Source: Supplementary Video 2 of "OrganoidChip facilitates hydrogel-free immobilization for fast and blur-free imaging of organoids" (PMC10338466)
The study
The authors build a chip that holds cardiac and intestinal organoids in small chambers for imaging. They compare it with conventional culture formats and use it to test responses to the drug doxorubicin.

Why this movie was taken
It shows calcium imaging in a conventional format, off the chip, with nothing holding the sample. It is a single grey-scale fluorescence view of one spontaneously contracting cardiac organoid in culture medium in a chamber slide (a related figure legend says petri dish). The organoid is made of cardiomyocytes derived from human induced pluripotent stem cells carrying the calcium sensor GCaMP2 (brighter when calcium rises). No drug treatment is mentioned for this movie. Calcium movies in the study were widefield, generally taken with a 10x objective at 100 frames per second; whether this file keeps that rate is not stated. The related figure covers 15 s, but the duration of this file is unsure. No clock or scale bar is visible in the two frames checked.

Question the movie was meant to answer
How do the position, shape and calcium signal of a free, contracting cardiac organoid behave within a fixed field of view during imaging?

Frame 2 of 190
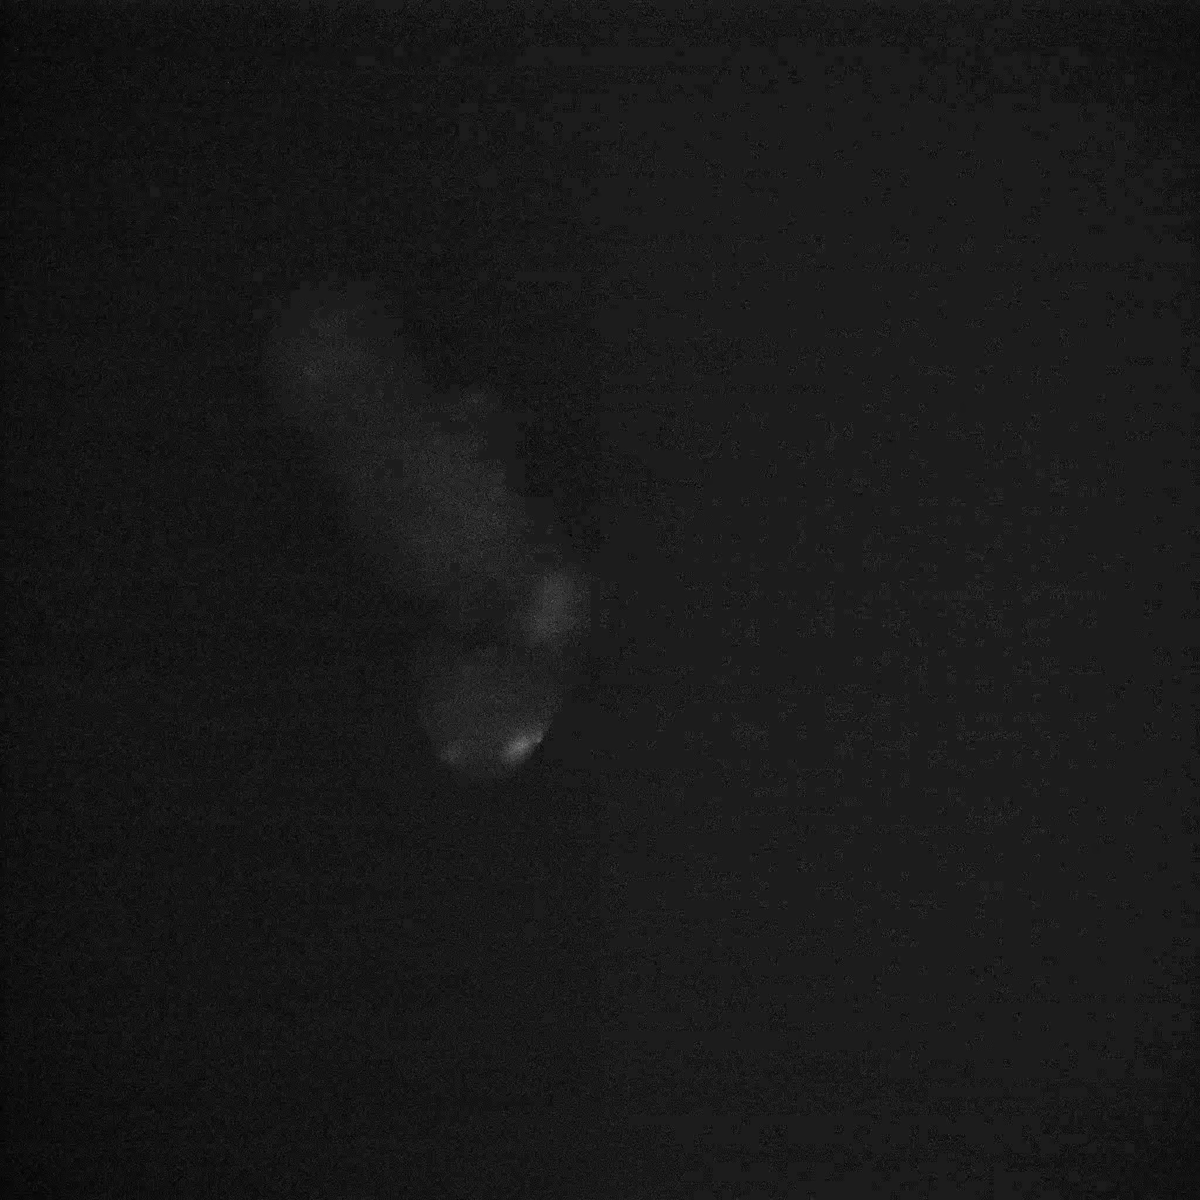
The organoid is a small piece of heart-like muscle built from human iPSC-derived cardiomyocytes, lying unrestrained in medium. In such tissue, pacemaker-like cells depolarise spontaneously and gap junctions pass the action potential from cell to cell. Calcium entering through L-type channels triggers further release from the sarcoplasmic reticulum, and that calcium lets myosin pull on actin. SERCA and the sodium-calcium exchanger then clear it, and the muscle relaxes. GCaMP2 reports this cycle, brightening with cytosolic calcium, somewhat behind the calcium itself. With nothing holding the tissue, each contraction can also shift or turn it, so the experiment tests whether calcium can be followed separately from movement.

At this moment the organoid is not at the height of a beat: GCaMP2 is only faintly above background through most of the tissue. The long body is somewhat brighter just before the bend, which could be calcium still being cleared after an earlier beat or simply thicker tissue; one frame cannot tell full rest from late recovery. The organoid is elongated, with a long, diffuse body joined at a narrower, bent region to a compact rounded lobe. Small patches at the bend and on the lobe's outer edge are brighter; they may hold more sensor, thicker tissue or raised resting calcium, perhaps in stressed cells. The lobe's sharper edge suggests it lies nearer focus than the blurred body, so brightness differences between them need not mean different calcium.

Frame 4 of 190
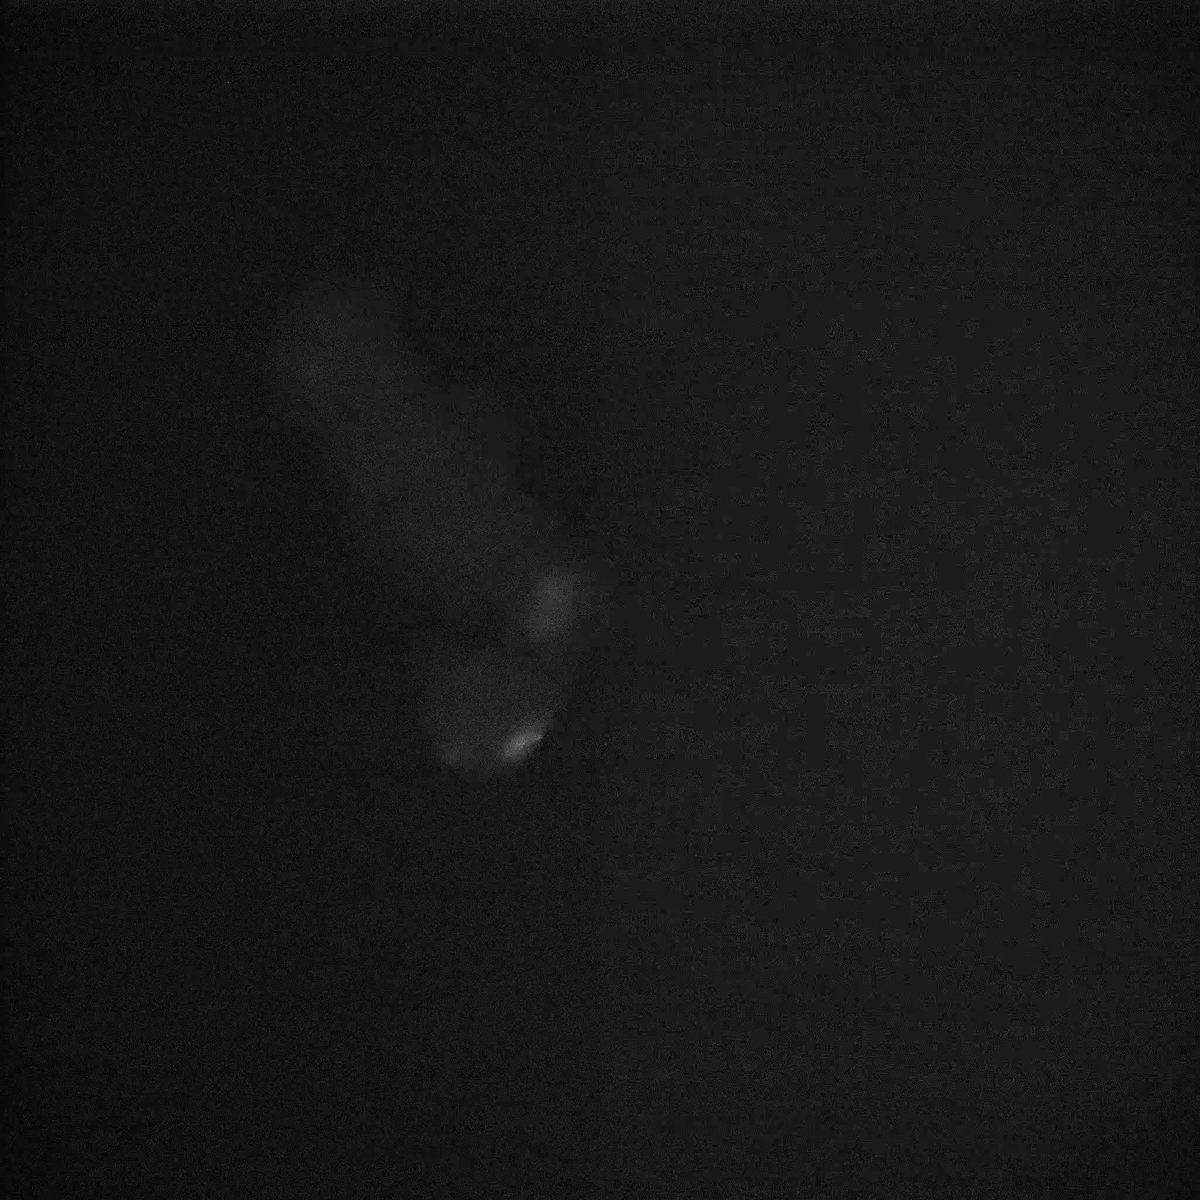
The organoid is probably finishing the recovery from an earlier beat, as SERCA and the sodium-calcium exchanger bring calcium back toward rest. From frame 2 to frame 4, GCaMP2 dims throughout the muscle: by nearly a third in the stretch just before the bend and a bulge on the body's flank, and by about a tenth to a fifth at the far end, along the body and in the lobe. The background hardly changes and the edge patch not at all, so a general loss of light or compression is a poorer explanation than the tail of a calcium transient. No rise spreads through the tissue, and its outline is unchanged, so no contraction is visible.

The patches at the bend and on the lobe's outer edge stay bright while the muscle around them dims. This fits a standing local difference, such as more sensor, thicker tissue or raised resting calcium, better than a wave caught in passing. Because calcium is still settling here, these frames are not yet a clean baseline.

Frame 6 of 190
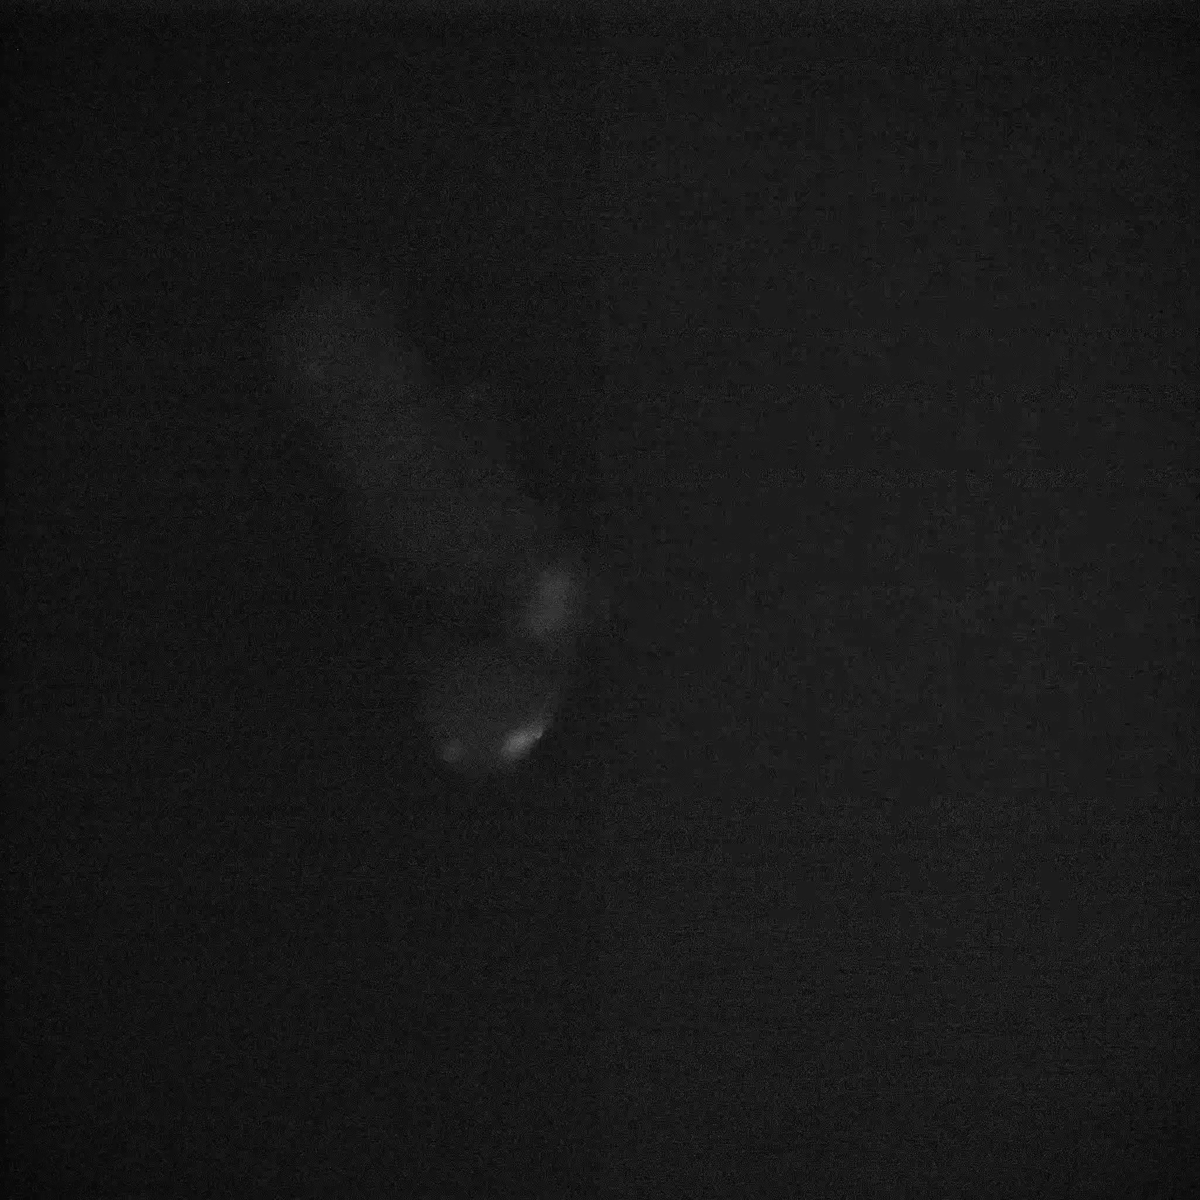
The organoid has almost reached rest, with no new beat. GCaMP2 slips a little lower again in the stretch before the bend, the flank bulge and the lobe, but by less than a tenth, much less than over the previous two frames. A decline that slows as it approaches a floor is what calcium removal by SERCA and the exchanger would give, so the tail of an earlier transient is now the best reading, and this dim level is close to the resting baseline.

The tissue keeps its shape but not quite its place: since frame 2 the lobe's edge patch has crept toward the far end by just under 1% of the organoid's length, a little in every frame and without any calcium rise. That is too small to name a cause yet, but it is not a contraction.

The patches at the bend and on the lobe's outer edge persist, which further favours a standing local difference over a fast passing wave. A smaller spot farther along the lobe's edge stands out slightly better, probably because the tissue around it has dimmed, so it is not evidence of local calcium release.

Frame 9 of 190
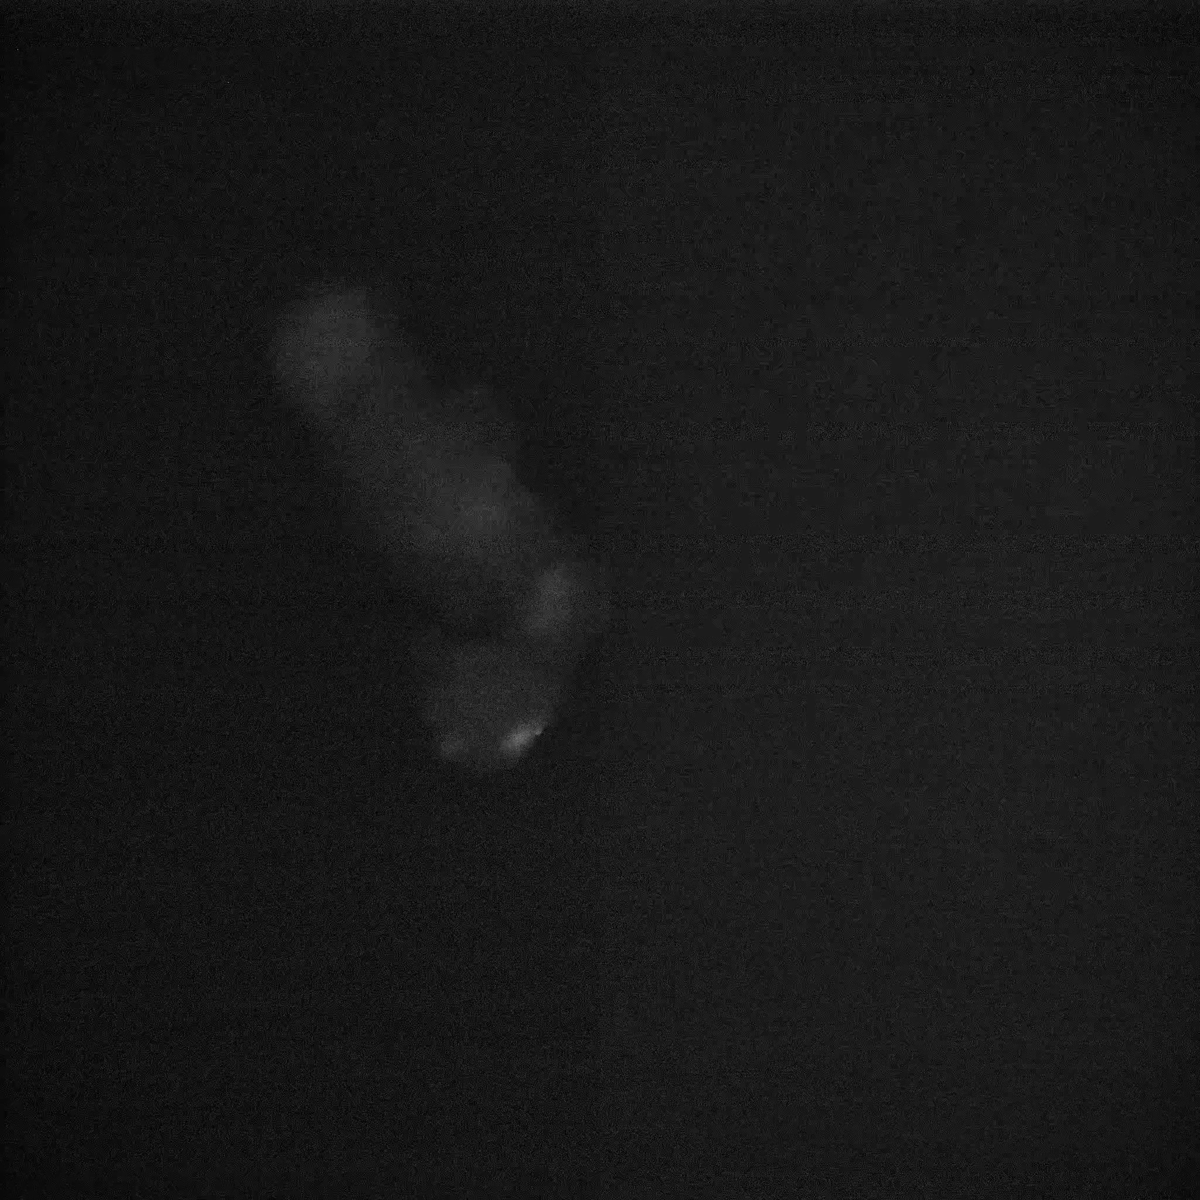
The organoid now starts a beat: after staying dim through frame 8, GCaMP2 brightens along the whole long body by frame 9 and more weakly in the lobe. The tissue has probably just been excited, with calcium entry triggering release from the sarcoplasmic reticulum. This supports the earlier reading of a resting baseline between beats.

The body's far end and the stretch just before the bend brighten most. Both rise within one frame step, so gap-junction conduction has outpaced the sampling and the pacemaker site cannot be placed; the weaker lobe may be activated later or contain fewer responsive cells. The lobe and bend have barely moved, so a calcium rise explains the brightening better than displacement, though a slight focus shift could add to it. Calcium leading force is expected in heart muscle.

The bright patches change little, suggesting a standing signal, perhaps from damaged or non-beating cells.

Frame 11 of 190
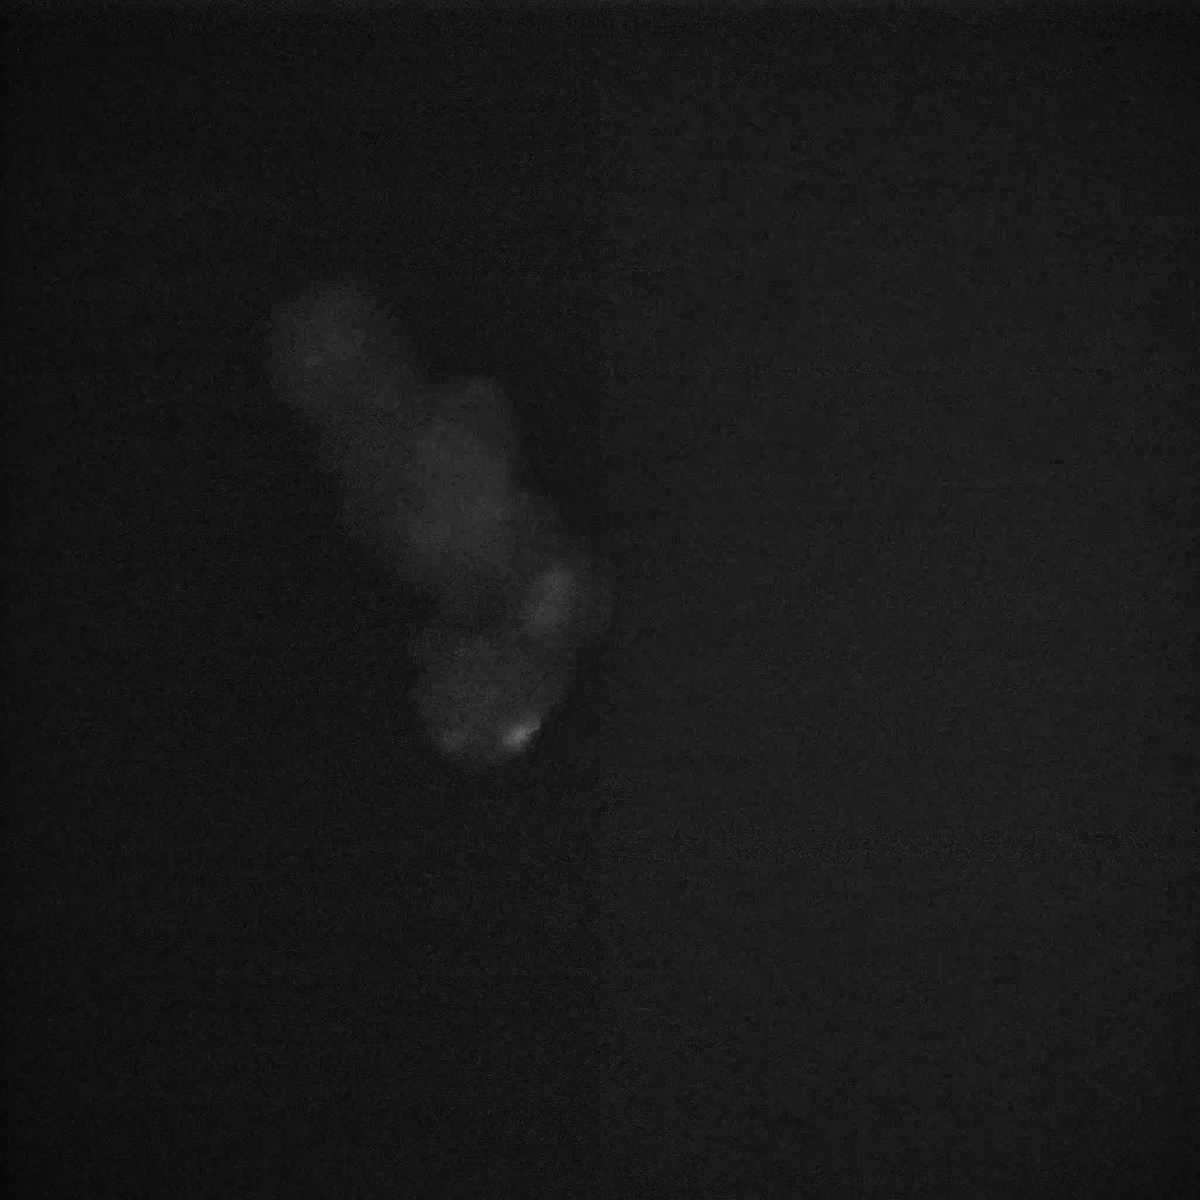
The organoid completes its calcium upstroke, contracts and starts to recover. GCaMP2 peaks throughout the muscle at frame 10. By then the bulge on the body's flank and the lobe, which had reached only about a third of their rise at frame 9, have caught up with the far end, which had reached about four fifths. By frame 11 the signal falls through the muscle, most clearly at the far end, while the bulge keeps more of its rise. Conduction was therefore not entirely too fast to resolve: the bulge and lobe trail the far end by less than a frame, perhaps because of their place on the conduction route, weaker coupling or slower calcium release, though focus could contribute.

SERCA and the sodium-calcium exchanger are probably now clearing calcium. If the file kept 100 frames per second, this rise and fall would take only tens of milliseconds. GCaMP2 signals in neurons took over 100 ms to fall by half even near body temperature (PMC2262942), so the frames are probably spaced more widely.

The beat also shortens the tissue: at frame 10 the far end is pulled in by roughly 2% of the organoid's length while the lobe's edge moves toward the bend. The far end has mostly sprung back by frame 11. So small a movement cannot explain the widespread rise and fall.

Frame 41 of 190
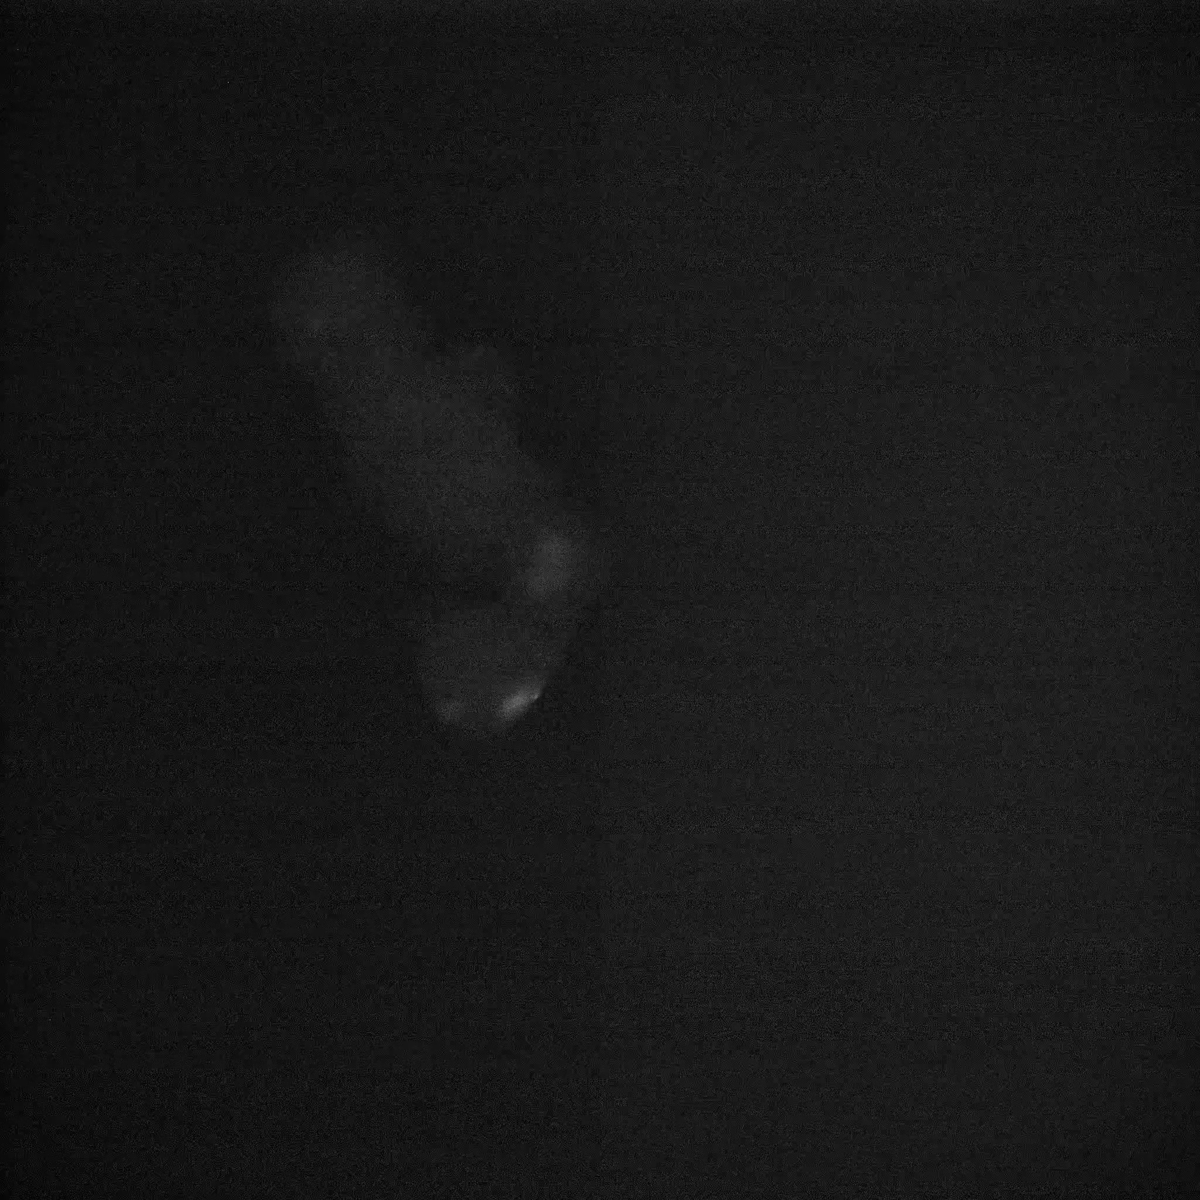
The organoid is beating rhythmically and has just cleared most of another calcium transient, its third since the first beat, after upstrokes near frames 19 and 28. After a dim rest at frame 37, GCaMP2 jumps throughout the muscle at frame 38, then fades by frame 41 to slightly above rest. This fast upstroke and slower decline fit near-synchronous calcium release followed by SERCA and exchanger removal, blurred by sensor kinetics. The far end again peaks and dims first while the flank bulge peaks about a frame later; at frame 28, caught early in its upstroke, the far end was already halfway up while the lobe had barely begun. This suggests a repeatable activation order, although the lobe is already bright at frame 38.

A cycle takes roughly nine or ten frames. If the file spans 15 s, that is probably near 80 beats per minute. Each beat briefly draws in the far end and pulls the lobe toward the bend before the tissue lengthens again.

Meanwhile the whole organoid has drifted, far end leading, along a line some 25 degrees off its long axis, by about 2% of its length per cycle and with its shape largely kept. The drift continues during quiet frames, which favours medium flow or poor anchorage over contraction alone, though beating may help; stage drift is possible. The bright patches travel with the tissue but scarcely pulse, supporting a standing signal.

